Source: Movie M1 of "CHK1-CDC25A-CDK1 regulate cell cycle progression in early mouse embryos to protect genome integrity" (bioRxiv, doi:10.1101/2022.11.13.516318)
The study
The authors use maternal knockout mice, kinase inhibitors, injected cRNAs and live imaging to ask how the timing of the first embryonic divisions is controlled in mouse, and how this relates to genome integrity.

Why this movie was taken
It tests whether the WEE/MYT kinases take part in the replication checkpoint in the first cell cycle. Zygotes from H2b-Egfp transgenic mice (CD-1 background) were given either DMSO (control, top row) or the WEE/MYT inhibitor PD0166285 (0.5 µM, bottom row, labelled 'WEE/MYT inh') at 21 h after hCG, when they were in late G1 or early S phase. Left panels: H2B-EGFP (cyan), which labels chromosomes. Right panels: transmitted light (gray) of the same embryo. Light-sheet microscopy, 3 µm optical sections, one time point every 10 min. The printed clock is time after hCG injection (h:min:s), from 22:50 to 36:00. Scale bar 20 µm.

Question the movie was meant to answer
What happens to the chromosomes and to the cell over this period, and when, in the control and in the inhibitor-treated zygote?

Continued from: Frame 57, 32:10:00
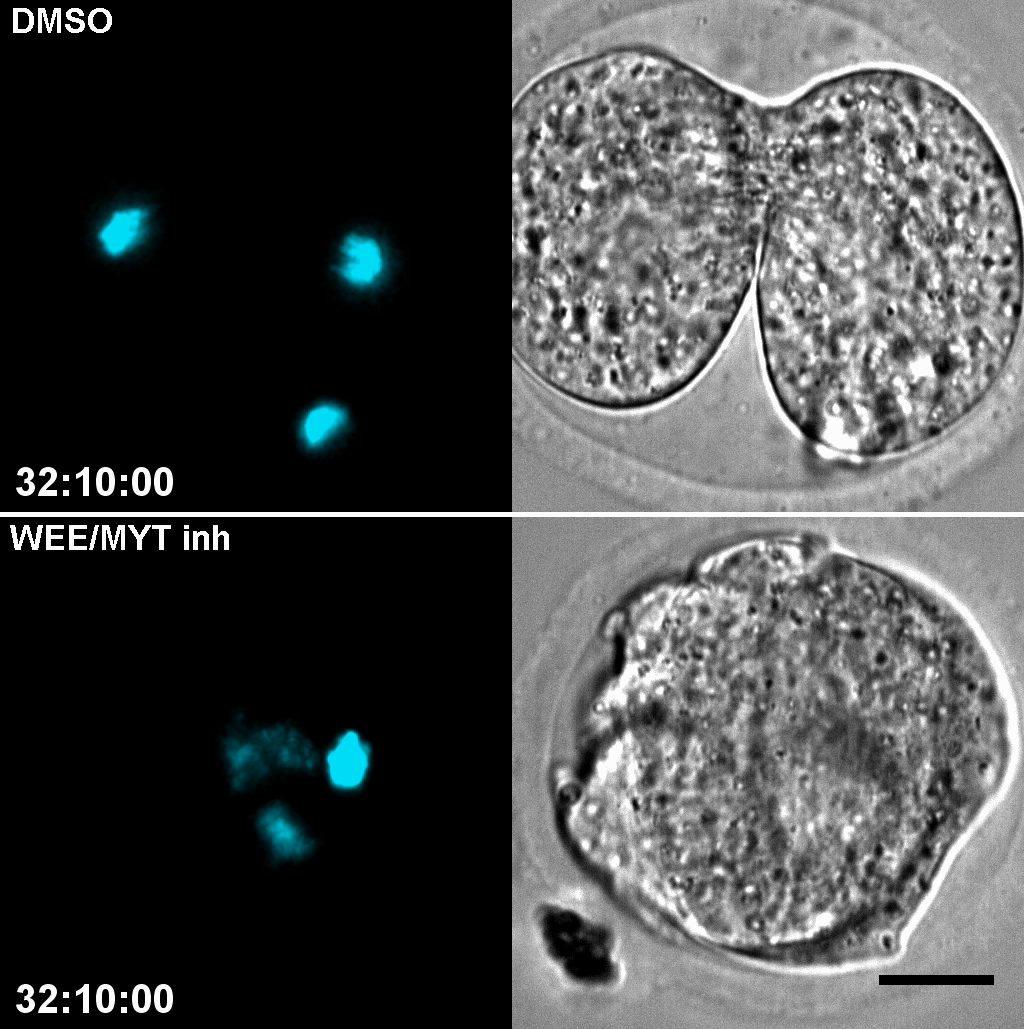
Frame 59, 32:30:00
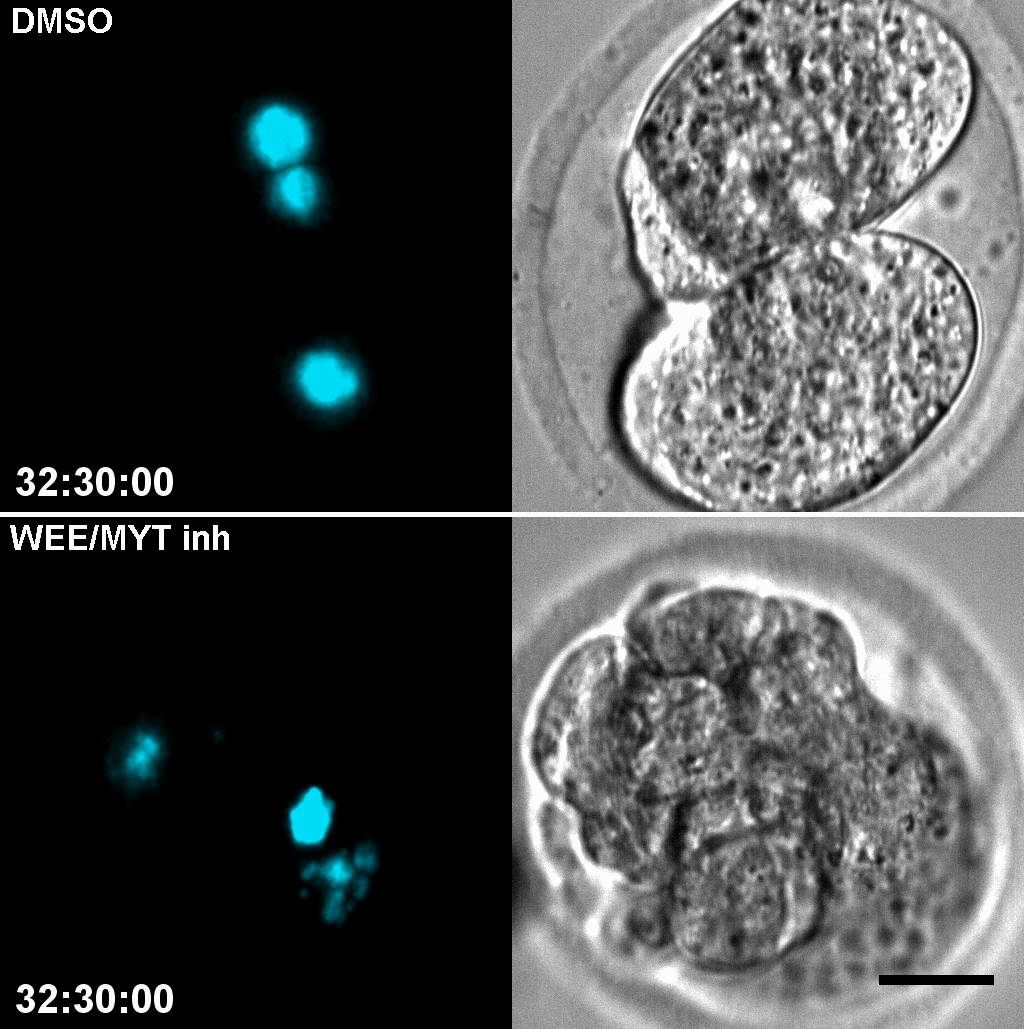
The control zygote has become a two-cell embryo and is leaving mitosis. By 32:20 a continuous boundary separates the blastomeres, though the frames cannot prove that the last cytoplasmic bridge is cut. By 32:30 the two main H2B sets, one per blastomere, are larger, rounder and softer-edged. This is probably decondensation and nuclear re-formation as CDK1 activity falls; the smaller adjacent signal is probably polar body chromatin.

The treated cell breaks into many unequal lobes. Deep clefts cut into one side at 32:20, and by 32:30 they divide much of the embryo, leaving one large cytoplasmic mass. Its spotted chromatin cluster now lies in that mass, about 40 µm from a fainter oval patch. The patch was already separate at 32:10, where the polar body signal had been, so it is probably polar body chromatin and the distance need not mean segregation; rolling of the embryo could widen it. Disordered mitotic exit could activate contractility without a bipolar spindle to position one furrow. Apoptotic fragmentation remains possible, but the lobes keep dense cytoplasm, arguing against simple lysis. Discrete spots at 32:30 show that the clouds at 32:10 did not mean complete decondensation.

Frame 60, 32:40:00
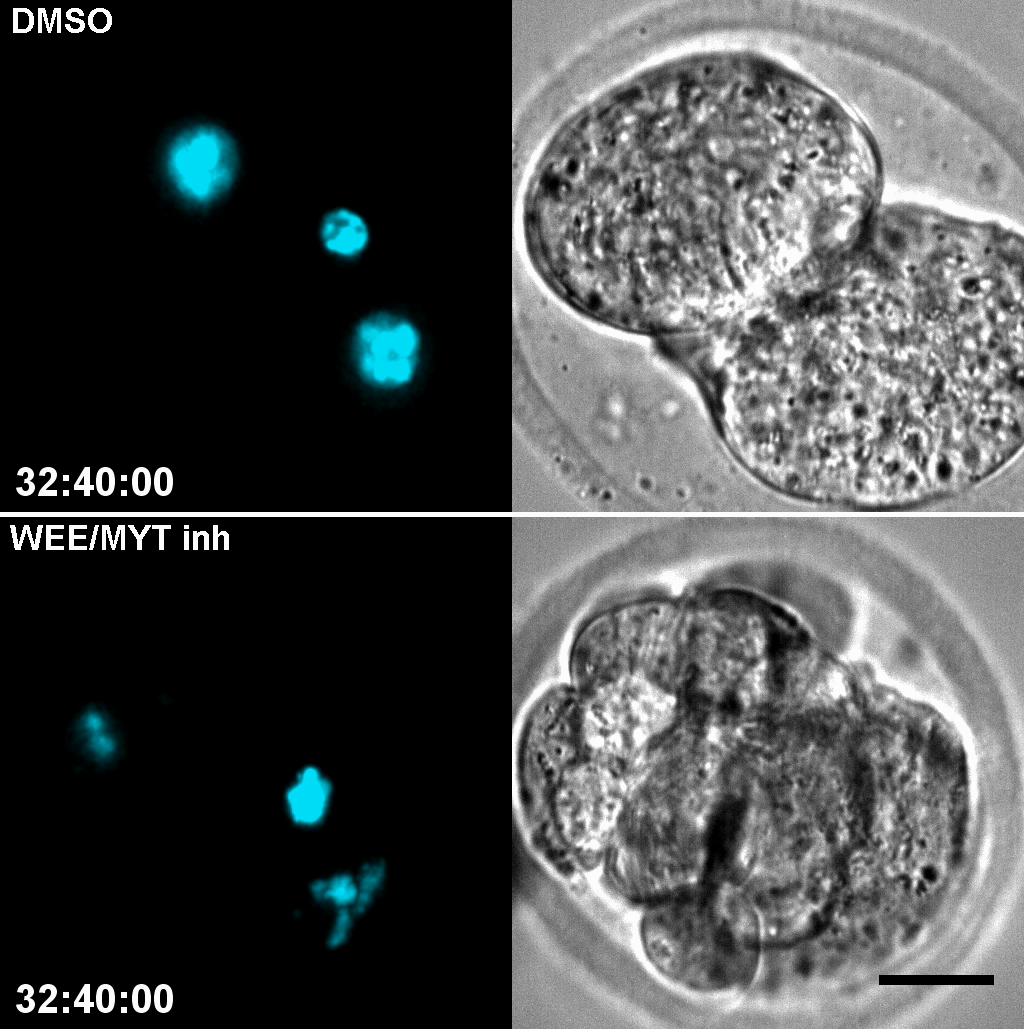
The control's daughter nuclei continue to re-form. The H2B sets grow only slightly, to about 12 µm, but their texture opens: one blastomere's chromatin is now a rounded, lobed body with a small dim centre, and the other has a dense core within a softer halo. Uneven decondensation probably explains this, with chromosome groups not yet merged into one smooth nucleus, though the envelope is unlabelled. The smaller mottled signal, almost touching one nucleus at 32:30, now lies clear of both nuclei in the cleft as the embryo turns, which supports its polar body identity.

The treated cell keeps fragmenting. Its lobes shift and new clefts cross the former large mass, while the spotted chromatin stretches into branching strands instead of forming a nucleus. The faint patch now lies about 50 µm from it, over a granular lobe, so it may be polar body chromatin or DNA carried in a fragment. Unguided contractility remains the likely driver; apoptosis is not excluded.

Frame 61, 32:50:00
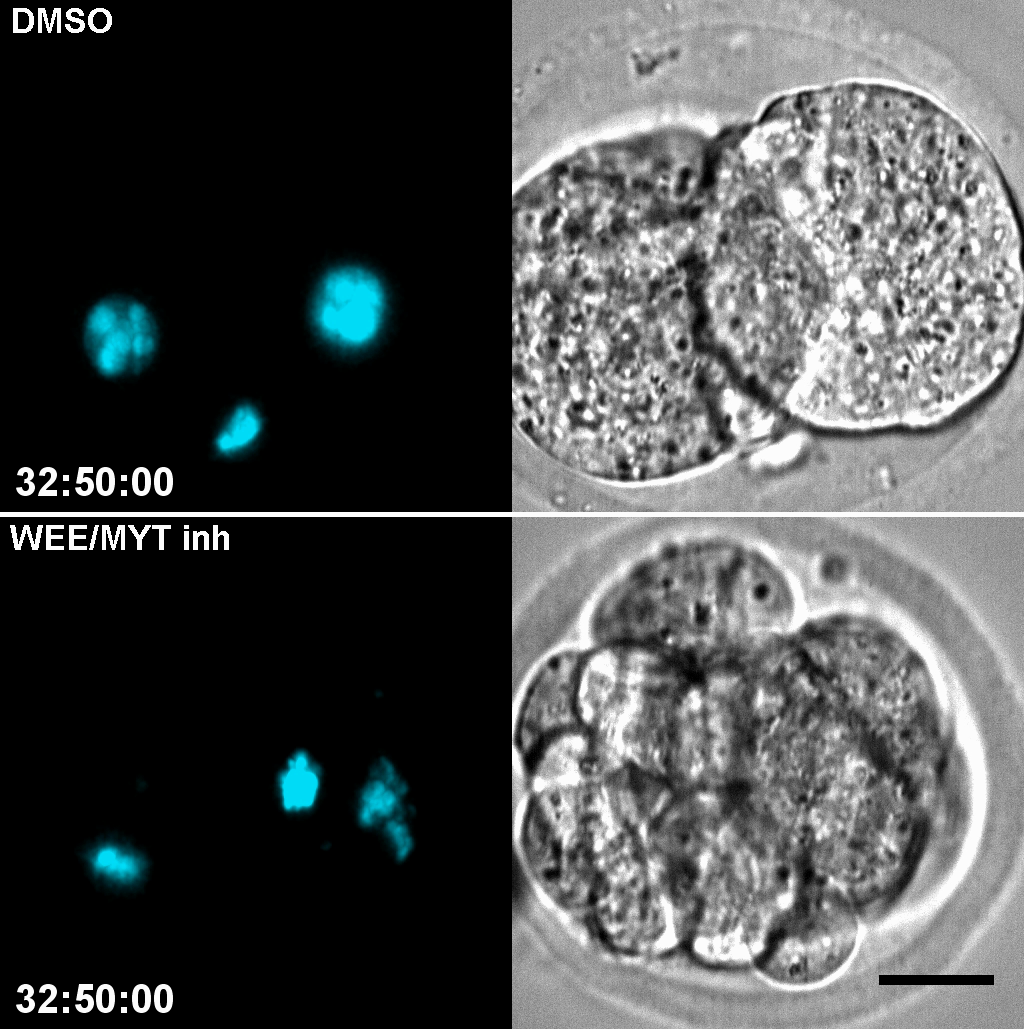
The control's daughter nuclei continue to re-form. One now has a smooth, round outline about 12 µm wide, with several H2B-rich lumps separated by dimmer spaces, while its sister, about 13 µm, is brighter and still more solid. The smooth outline probably reflects an envelope forming around chromatin that is still loosening. Since the cores of the pronuclei were also H2B-bright, some of the lumps may be early nucleolus precursor bodies and the dim spaces nucleoplasm, but remaining condensed chromosome groups would look similar. The embryo has turned too far to match each nucleus confidently to its earlier counterpart. The polar body chromatin remains in the cleft, and its elongated shape may be due to the new viewing angle.

The treated cell is now subdivided into many rounded, unequal lobes by sharper boundaries. Its branching chromatin appears as a granular cluster again, with no smooth nucleus, so rotation could explain part of that change. The fainter patch has moved along with a granular lobe, which supports its being inside that lobe, either as polar body chromatin or as DNA in a fragment. Faint specks may be stray chromosome pieces. Contractile fragmentation and apoptosis remain unresolved.

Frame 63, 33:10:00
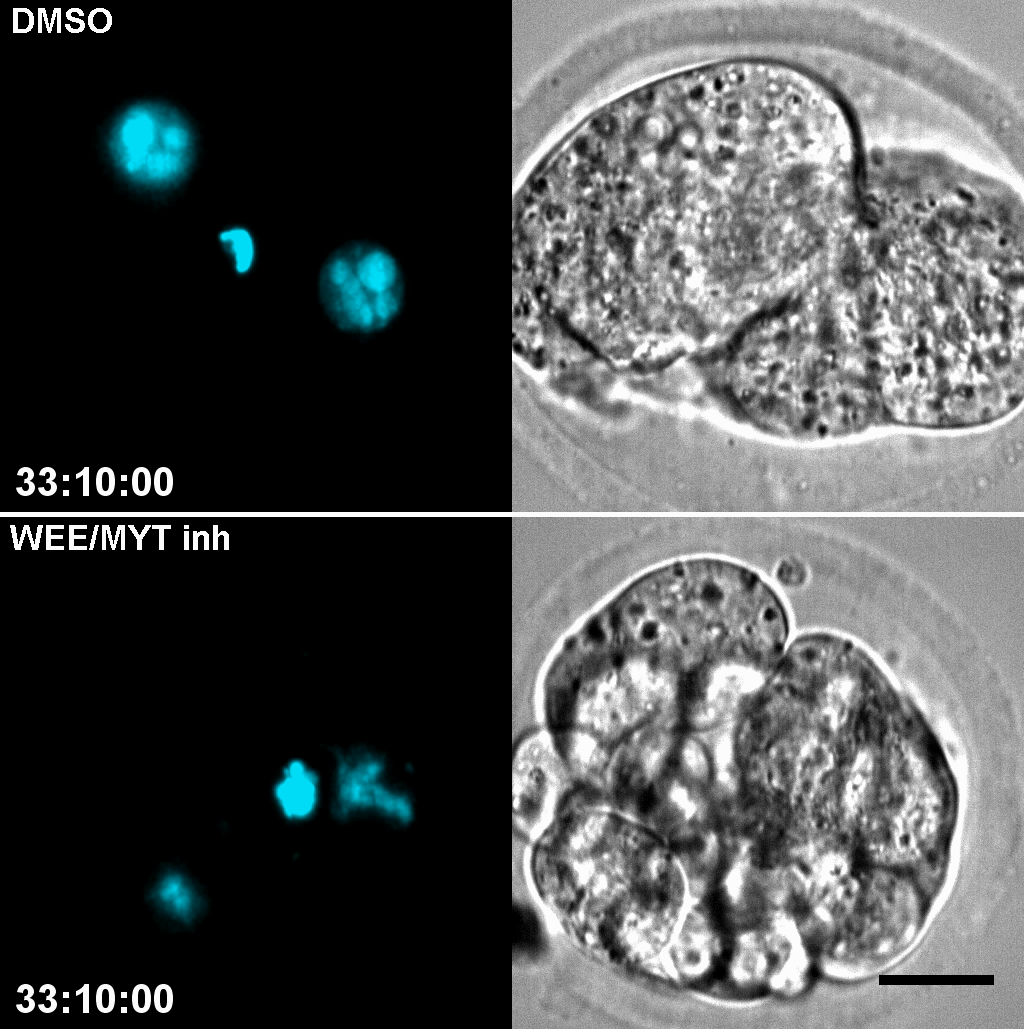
The control's two daughter nuclei enlarge and converge on the same interphase-like organisation. Both are round and about 14-15 µm wide by 33:10, up from roughly 12-13 µm, probably as envelopes import protein and chromatin loosens after CDK1 inactivation. The sister that was more solid now also shows rounded H2B-rich bodies in a dimmer background. Small round bodies overlie these in transmitted light in one nucleus, which favours nucleolus precursor bodies over leftover condensed chromosomes. The polar body chromatin stays compact and does not expand with them.

The treated cell still rebuilds no recognisable nucleus. Its irregular cluster remains branched and becomes hazier, beside the bright external debris, while its lobes round up and shift without obvious lysis. The faint patch now straddles a lobe's edge, so its location inside that lobe is less certain. Contractile fragmentation and apoptosis remain possible.

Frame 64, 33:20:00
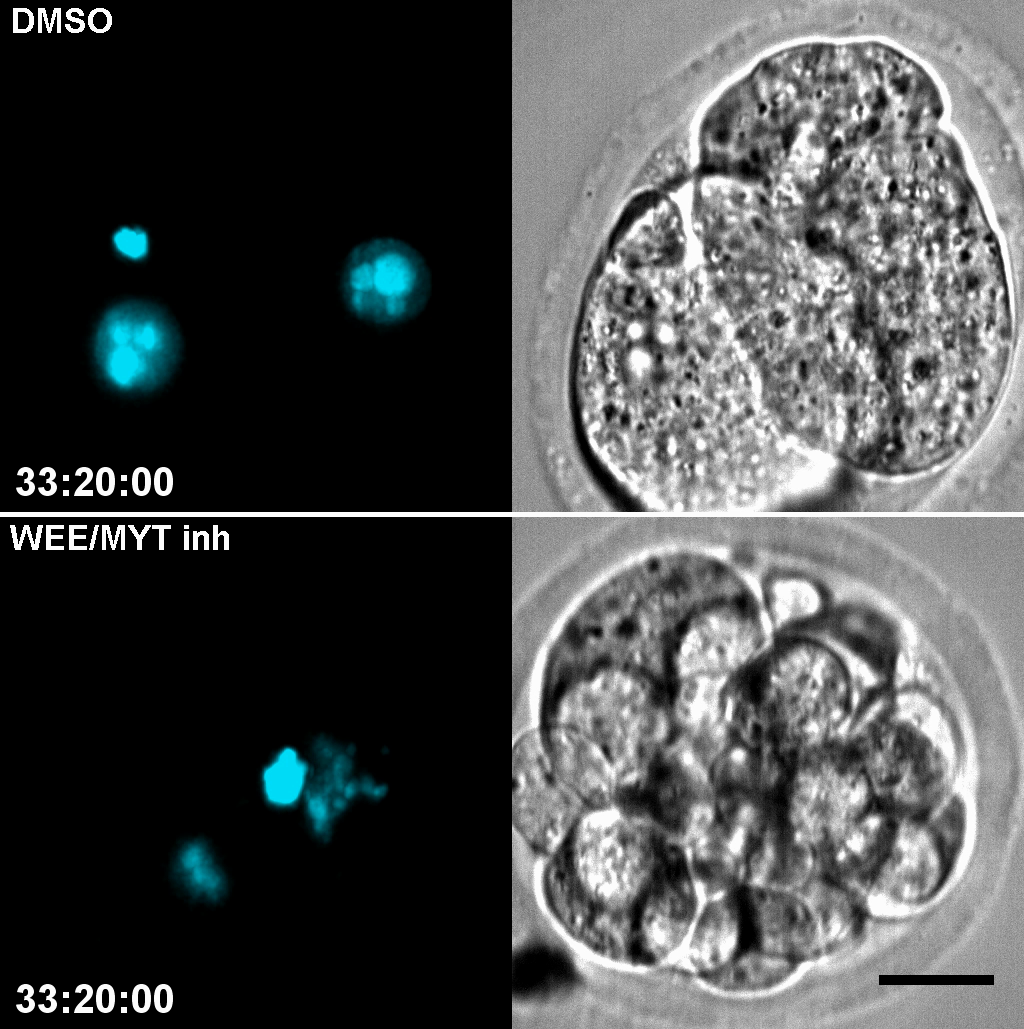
The treated cell shows many more rounded lobes, but it may be rolling rather than dividing its cytoplasm faster. Where one large mass stood at 33:10, several lobes about 10-15 µm wide are in view by 33:20. The upper lobe, recognisable by its vesicles, stays in place but looks wider, and the chromatin cluster shifts to touch the outline of the external debris, so different parts of the embryo are probably coming into focus on top of one another. New cleavage of the large mass is possible but not shown. H2B remains in the branched cluster and the fainter patch, so most lobes probably lack chromatin. Cortical actomyosin contracting without a bipolar spindle to position it could have made such lobes, but so could apoptotic blebbing. The branched cluster loosens into faint granules and forms no nucleus. The fainter patch now overlies a cleft, so it cannot be assigned to one lobe.

The control's daughter nuclei hold at about 14-15 µm while their H2B-rich bodies stand out more clearly from the nucleoplasm. In one nucleus, three of these match three round bodies in transmitted light, in the same arrangement, strengthening their identification as nucleolus precursor bodies and an orderly return to interphase.

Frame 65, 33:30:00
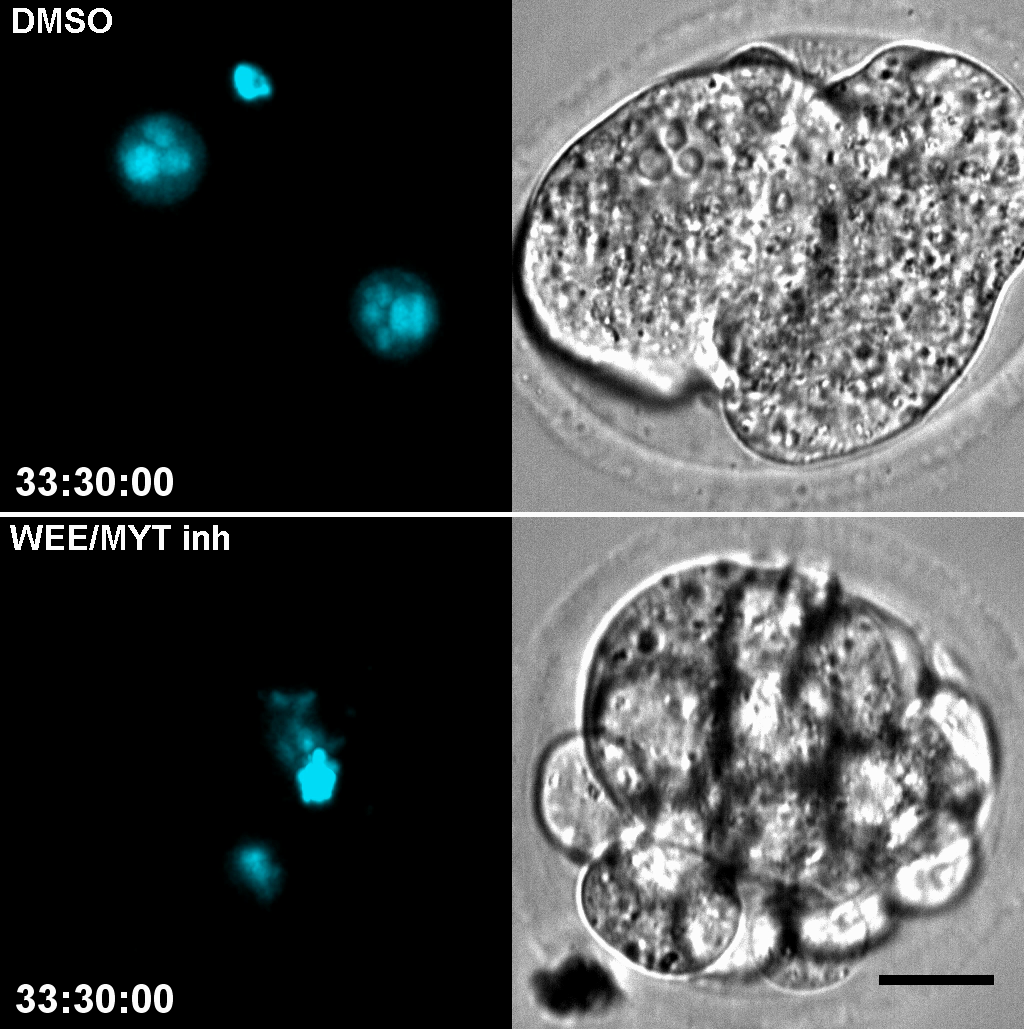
The control's daughter nuclei hold steady in early interphase, still round and about 15 µm wide. The embryo has turned, and in one nucleus three smooth, spherical bodies, each about 5 µm across, are now sharply in focus in transmitted light and coincide with its three H2B-rich bodies. Because the match survives a new viewing angle, it strongly supports nucleolus precursor bodies over leftover condensed chromosomes. The sister nucleus has one large body and several smaller ones, while the polar body chromatin stays compact.

The treated cell keeps its fragmented form but reshapes it. Its large upper lobe persists and a round lobe stands out at its side; neighbouring lobes elongate and their boundaries change, with no clear further burst of division. The granular chromatin moves around the bright mass to a new side, further evidence that the two are separate, although tilting of the embryo or cytoplasmic flow could explain the shift. It still forms no nucleus. Continued lobe movement without obvious lysis fits persistent cortical contractility, but does not exclude apoptosis.

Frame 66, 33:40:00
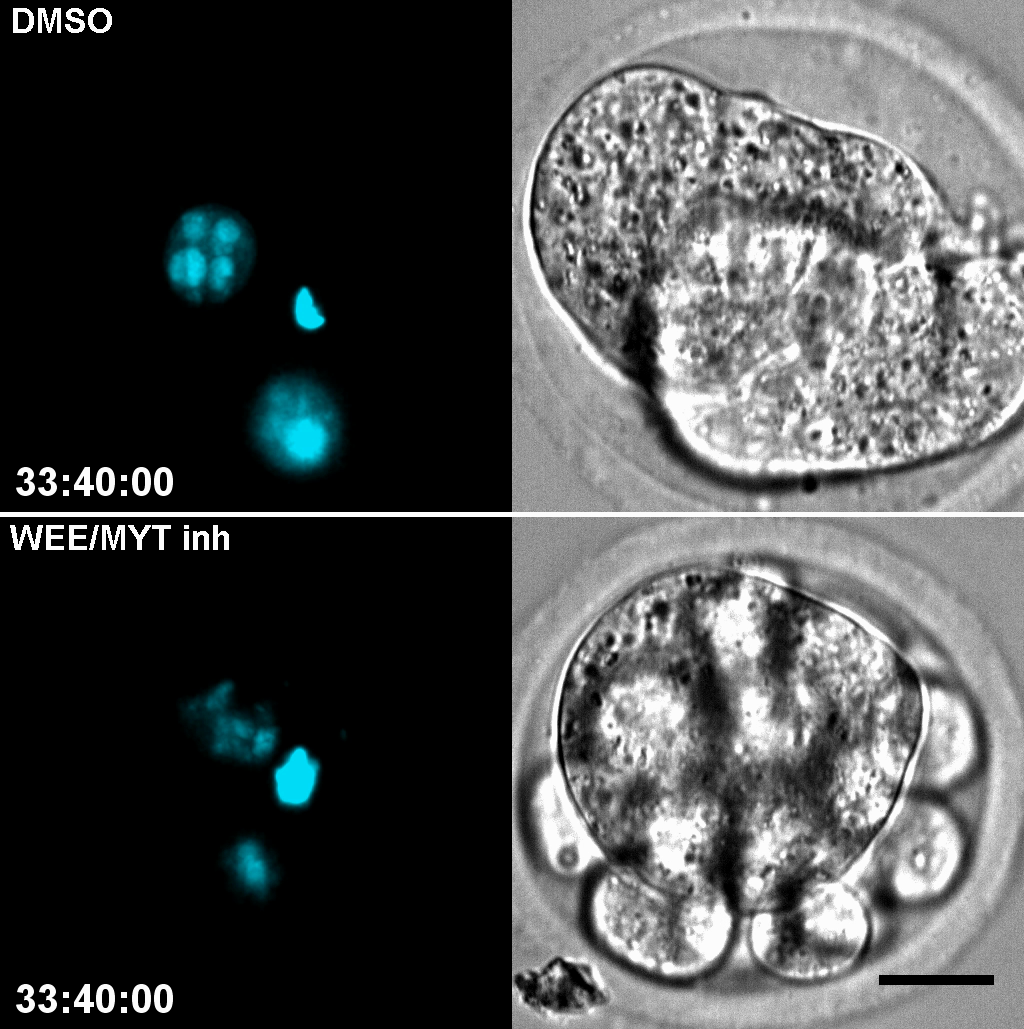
The treated cell keeps one large body of cytoplasm, with small fragments only around it. A smooth-edged mass about 65 µm wide is now in focus, with several small round lobes around its rim. The pale patches inside it largely match those at 33:30, so they are probably lobes lying above or below this mass and brought out of focus by a slight tilt. Rapid retraction or fusion of lobes is possible but less likely. Peripheral fragmentation around an undivided centre fits contractility without a spindle to position one furrow, though apoptotic blebbing remains possible. The granular chromatin separates from the outline of the external debris and resolves into spots, still with no nucleus.

The control's daughter nuclei remain about 15 µm wide. The embryo's turn now shows at least four H2B-rich bodies in one nucleus and one dominant body in its sister, so the shorter apparent distance between them probably reflects viewing angle, not nuclear migration.

